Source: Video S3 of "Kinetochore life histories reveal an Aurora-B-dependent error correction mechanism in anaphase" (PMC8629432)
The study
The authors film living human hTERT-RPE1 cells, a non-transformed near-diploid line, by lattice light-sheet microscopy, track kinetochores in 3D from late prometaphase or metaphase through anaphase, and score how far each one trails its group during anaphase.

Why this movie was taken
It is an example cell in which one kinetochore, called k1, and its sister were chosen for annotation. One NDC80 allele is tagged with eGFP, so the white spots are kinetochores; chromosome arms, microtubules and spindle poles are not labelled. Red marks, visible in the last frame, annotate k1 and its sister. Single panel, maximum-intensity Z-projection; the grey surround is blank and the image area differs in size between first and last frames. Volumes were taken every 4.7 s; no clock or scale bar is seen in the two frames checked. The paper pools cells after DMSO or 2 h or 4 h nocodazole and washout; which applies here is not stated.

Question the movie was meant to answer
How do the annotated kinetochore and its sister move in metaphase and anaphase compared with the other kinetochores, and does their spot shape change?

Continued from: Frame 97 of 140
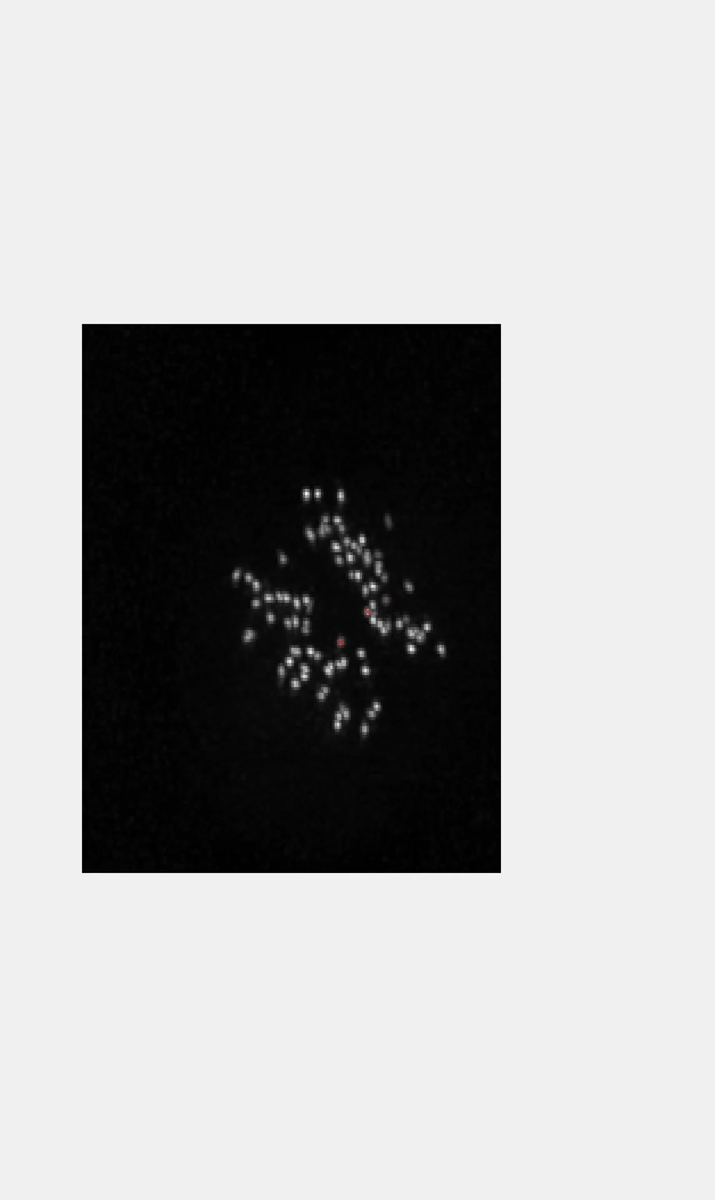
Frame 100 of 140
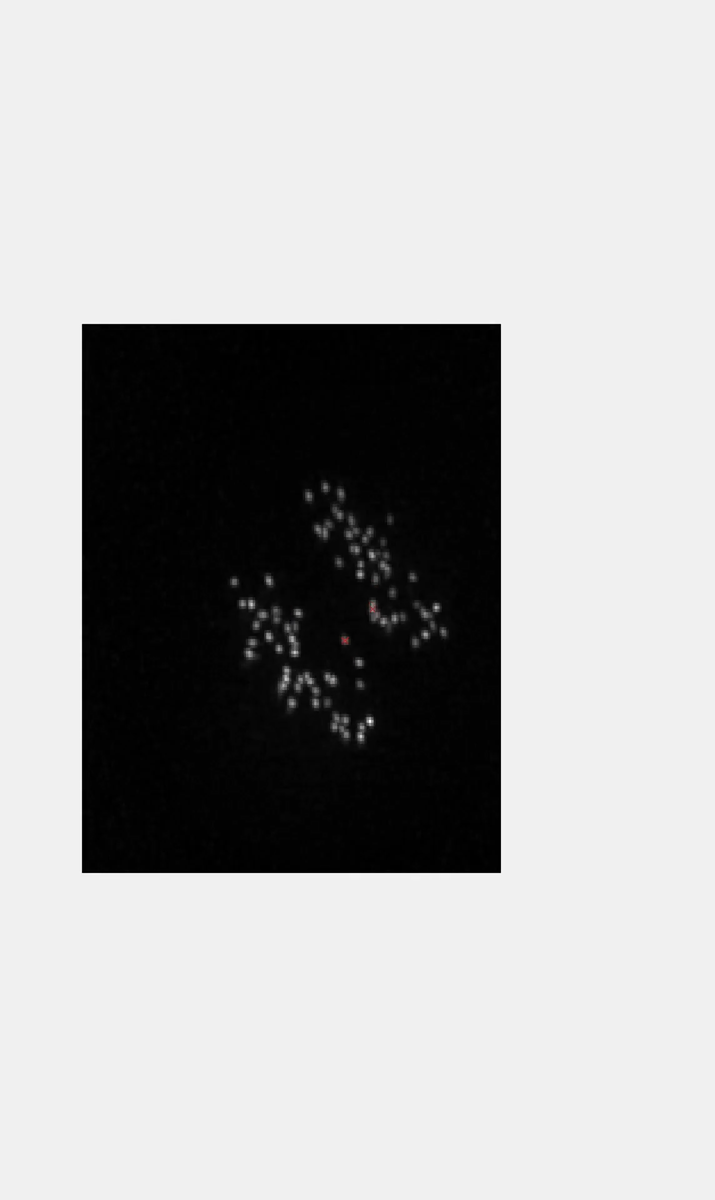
The cell pulls its two kinetochore groups further apart over about 14 s, but it leaves the inner marked sister behind, now an evident laggard. Kinetochores nearest it on its own side keep moving away across the spindle's middle, so the gap between it and them opens. The inner sister stays put for about 5 s, then moves the wrong way, while the outer sister moves poleward by the same amount. The pair therefore shifts as a unit, and its projected spacing does not change.

Sisters moving together in this way revive residual linkage, which the earlier widening had weakened: a tether could let the outer sister drag its partner and be slowed by it. A merotelic inner sister pulled by the wrong pole could also move like this, but would not obviously slow its partner, and microtubules are not visible. A simple late start explains the wrong-way motion less well. Much of the outer sister's group still advances further than it does. Two unmarked kinetochores beside the inner sister also trail, but they move toward their group. The groups now separate more clearly at the end where they had met. Neither marked sister shows convincing stretching.

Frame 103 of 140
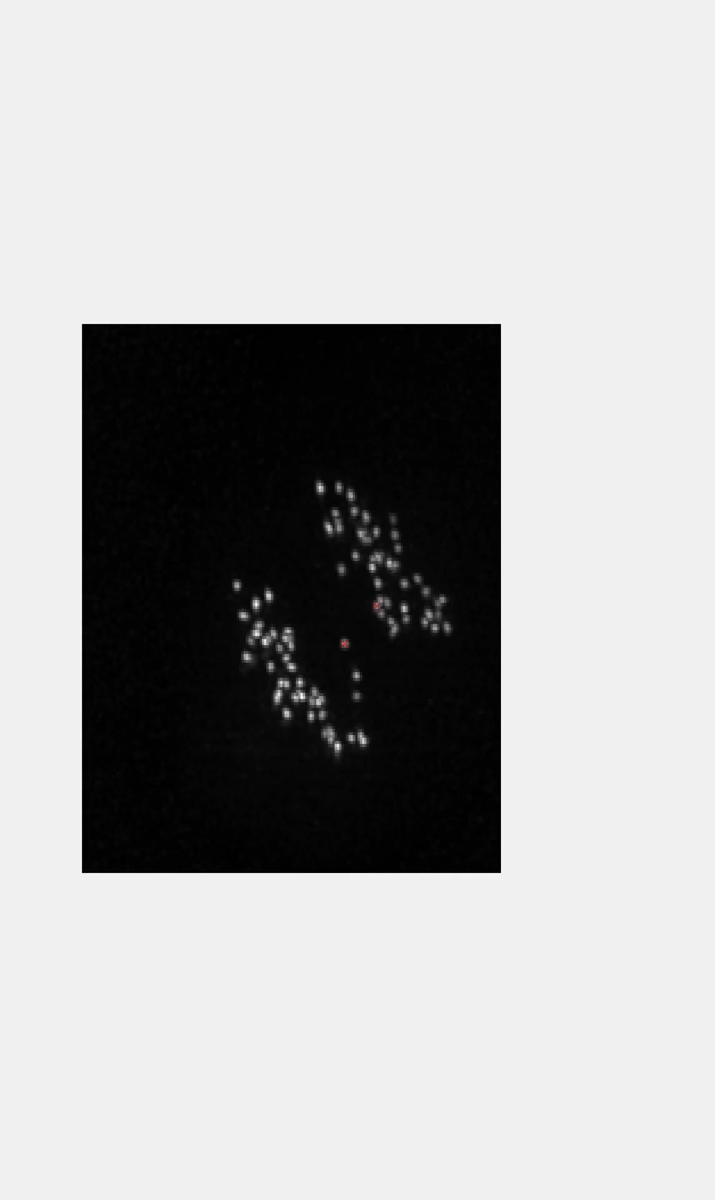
The inner marked sister is still failing to segregate with its group, while the rest of anaphase becomes tidier. Over about 14 s both groups draw into narrower rows, and the space between them clears apart from a few laggards, as expected if shortening kinetochore microtubules and spindle elongation carry each group as a unit.

The inner sister holds near the spindle's middle for about 9 s, then shifts slightly toward its own group, though some of this last step is drift of the whole cell. The two unmarked trailers advance further, so its isolation grows. That difference favours opposing pulls, as in merotely, over a general delay.

The sisters' spacing now widens by 15-20%, first as the outer sister moves poleward and then as the inner one shifts, so the stall in widening I noted was temporary. A rigid linkage is therefore less likely, although an elastic tether could still be stretching. The outer sister remains on its row's gap-facing edge. Neither sister is clearly elongated, so any opposing pulls are not visibly deforming the Ndc80 spot.

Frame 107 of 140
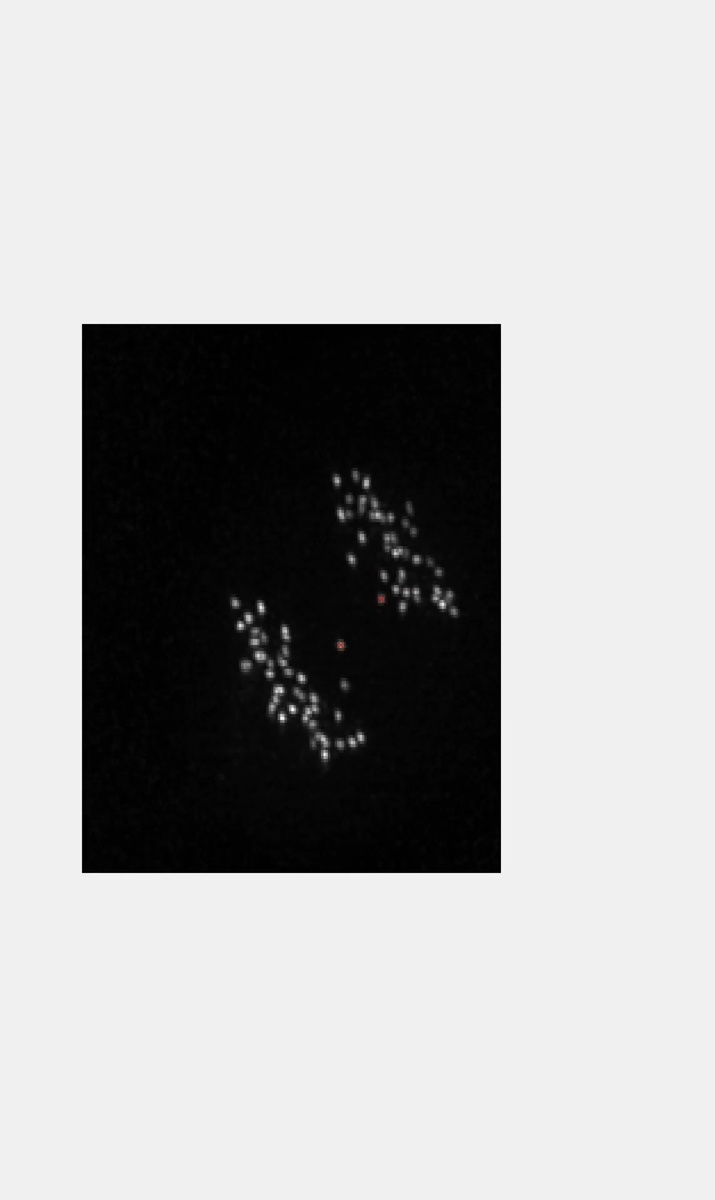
The inner marked sister, probably k1, remains trapped near the spindle's middle while its group leaves it behind. Over about 19 s it creeps only slightly toward its group, as expected if microtubules from both poles hold it in near-balanced tension. The two unmarked trailers beside it advance several times further, and one has almost rejoined the group. They therefore look merely late, whereas the marked laggard increasingly fits merotely, although its microtubules remain unseen.

The outer sister hesitates for about 10 s as its row moves on, then heads poleward, still on the gap-facing edge. The sisters' projected spacing grows by roughly a quarter, almost all during that second half. The inner sister does not follow its partner, which further weakens the idea of residual linkage as the main cause of the lag, although a compliant tether is not excluded. Both groups keep separating, and neither marked kinetochore visibly elongates, so any opposing pulls still leave its Ndc80 spot compact.

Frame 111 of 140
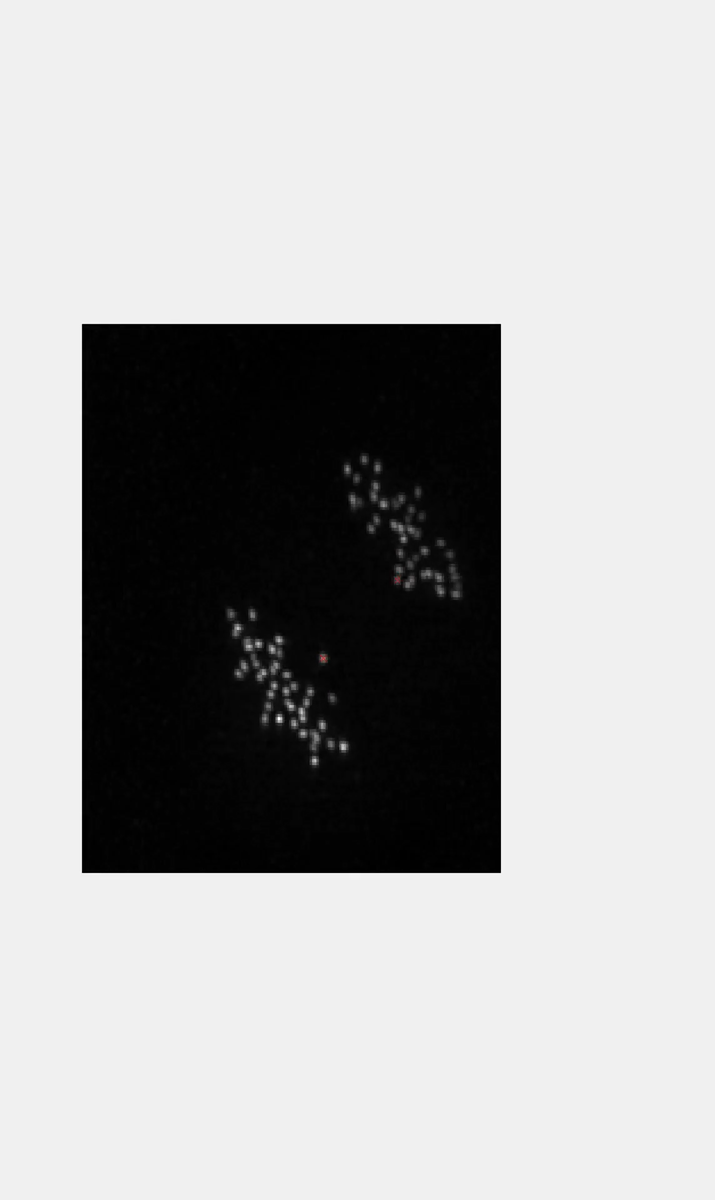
The inner marked sister is now escaping the spindle's middle: over about 19 s it moves steadily toward its own group, roughly twice as fast as that group advances. The laggard is therefore catching up, though it still sits exposed in the gap. In a merotelic kinetochore, this would happen if shortening microtubules from the correct pole began to win while those from the wrong pole lengthened or let go; neither set is visible. My earlier "trapped" thus described only a temporary stall.

The outer sister pauses for the first 5 s or so, then moves poleward faster than its row and ends almost within its edge. The sisters' projected spacing grows by about three-quarters, their largest gain so far. With both now recovering, a compliant linkage that finally yielded also remains possible. The nearest unmarked trailer also gains on its group, so late catching up is not unique to the marked sister. Both marked spots remain compact.

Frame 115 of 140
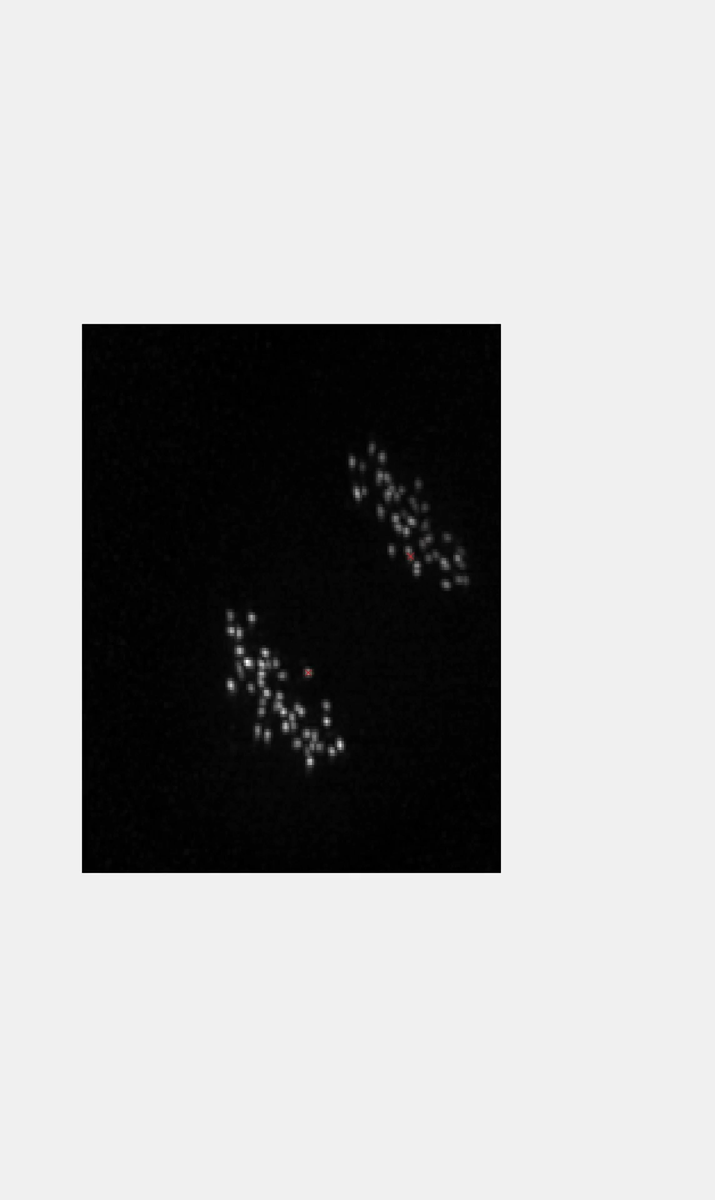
The lagging chromatid keeps catching up: over about 19 s the inner marked sister, probably k1, moves more than twice as far as its group. Its distance from the group's centre falls by about a fifth, although it remains the clearest laggard. The approach is uneven, with a quick first step, about 10 s of slow creep, then another advance. If the attachment is merotelic, such stop-start motion could mean that correct-pole microtubules are winning while wrong-pole ones intermittently resist, lengthen or detach.

The outer sister also outpaces its group, covering about twice the distance mostly in the first 15 s, and now sits within the row with an unmarked kinetochore on its gap side. The sisters' projected spacing grows by about 40%, so any remaining linkage is too compliant to hold them, though an earlier tether that has yielded still fits the recovery of both. The groups themselves separate by only about 10%, more slowly than before and with both sides moving. The inner spot stays compact; the outer one touches neighbours too closely for its shape to be judged.

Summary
The cell aligned its chromosomes, separated their sisters and partly recovered one laggard. Kinetochores couple chromosomes to microtubules; opposing pulls make joined sisters oscillate until separase cuts cohesin, then shortening microtubules and spindle elongation draw them apart.

For about the first 6.5 min (to about frame 86) the kinetochores formed one band, which became narrower and more even. The marked sisters stayed tethered and oscillated, reversing roughly every 35 s, then swung much less from about 5 min onward. Anaphase probably began at about 6.7-7 min (frames 86-91) and was clear by 7.4 min (frame 95).

In early anaphase the marked sisters shifted together rather than parting briskly (frames 91-100). The inner one, probably k1, stalled near the spindle's middle from about 7.5 to 8.3 min (frames 97-107), once moving slightly the wrong way. It then outpaced its group from 8.3 to 8.9 min (frames 107-115), yet remained the clearest laggard at frame 115. The recording effectively ends there, because frames 116-140 repeat that image, so final rejoining is not shown. Merotely followed by partial correction fits, as does a sister tether that yielded; neither microtubules nor DNA are labelled.

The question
Partly answered. In metaphase, the marked sisters oscillated at least as widely as most neighbours that could be followed (frames 2-67), then quietened. In the wider study, persistently lagging kinetochores tended to oscillate less [PMC8668953], so this pair fits that trend only late, if at all. In anaphase, the inner sister lagged: its group left it near the middle (frames 97-107), then it partly caught up (107-115). Its partner also advanced slowly and haltingly, but sat within its row by frame 115. Their projected spacing roughly tripled between frames 103 and 115, so separation was delayed rather than blocked.

The inner spot did not elongate while it stood alone in the gap (frames 97-115): it stayed about the size of isolated unmarked kinetochores. By contrast, a marked laggard in another movie of this study shows an obvious tail. The outer spot was compact when separate from its neighbours (frames 104-110) but cannot be judged when it touched them. Stretch in depth would be hidden, the marks cover part of each spot, and they do not say which sister is k1.

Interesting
1. Both sisters of the lagging pair were slow, shifted together, then sped up within seconds of each other (frames 91-115, speeding up near 107-109). An elastic tether, such as catenated DNA, may have yielded; merotely of the inner sister alone would not obviously slow its partner. Confidence: moderate in the motion, low in the cause. Test: image PICH-coated DNA threads, or cut between the sisters with a laser.

2. Two unmarked kinetochores near the laggard also trailed, but advanced sooner (frames 97-107). Neighbouring attachments may share a local error or late release, or this may be chance. Confidence: moderate in the lag, low in a shared cause. Test: map 3D laggard clustering across many cells with microtubules labelled.

3. In metaphase, the leading sister sometimes seemed to stall before its partner reversed (clearest in frames 47-62), and spacing narrowed around many turns. Human sisters are known to switch leader-first more often than trailer-first, but do both [PMC4764575]. Confidence: low to moderate, since tilt mimics spacing changes. Test: 3D sister tracking with a microtubule plus-end marker, comparing switch order in pairs that later lag and pairs that do not.

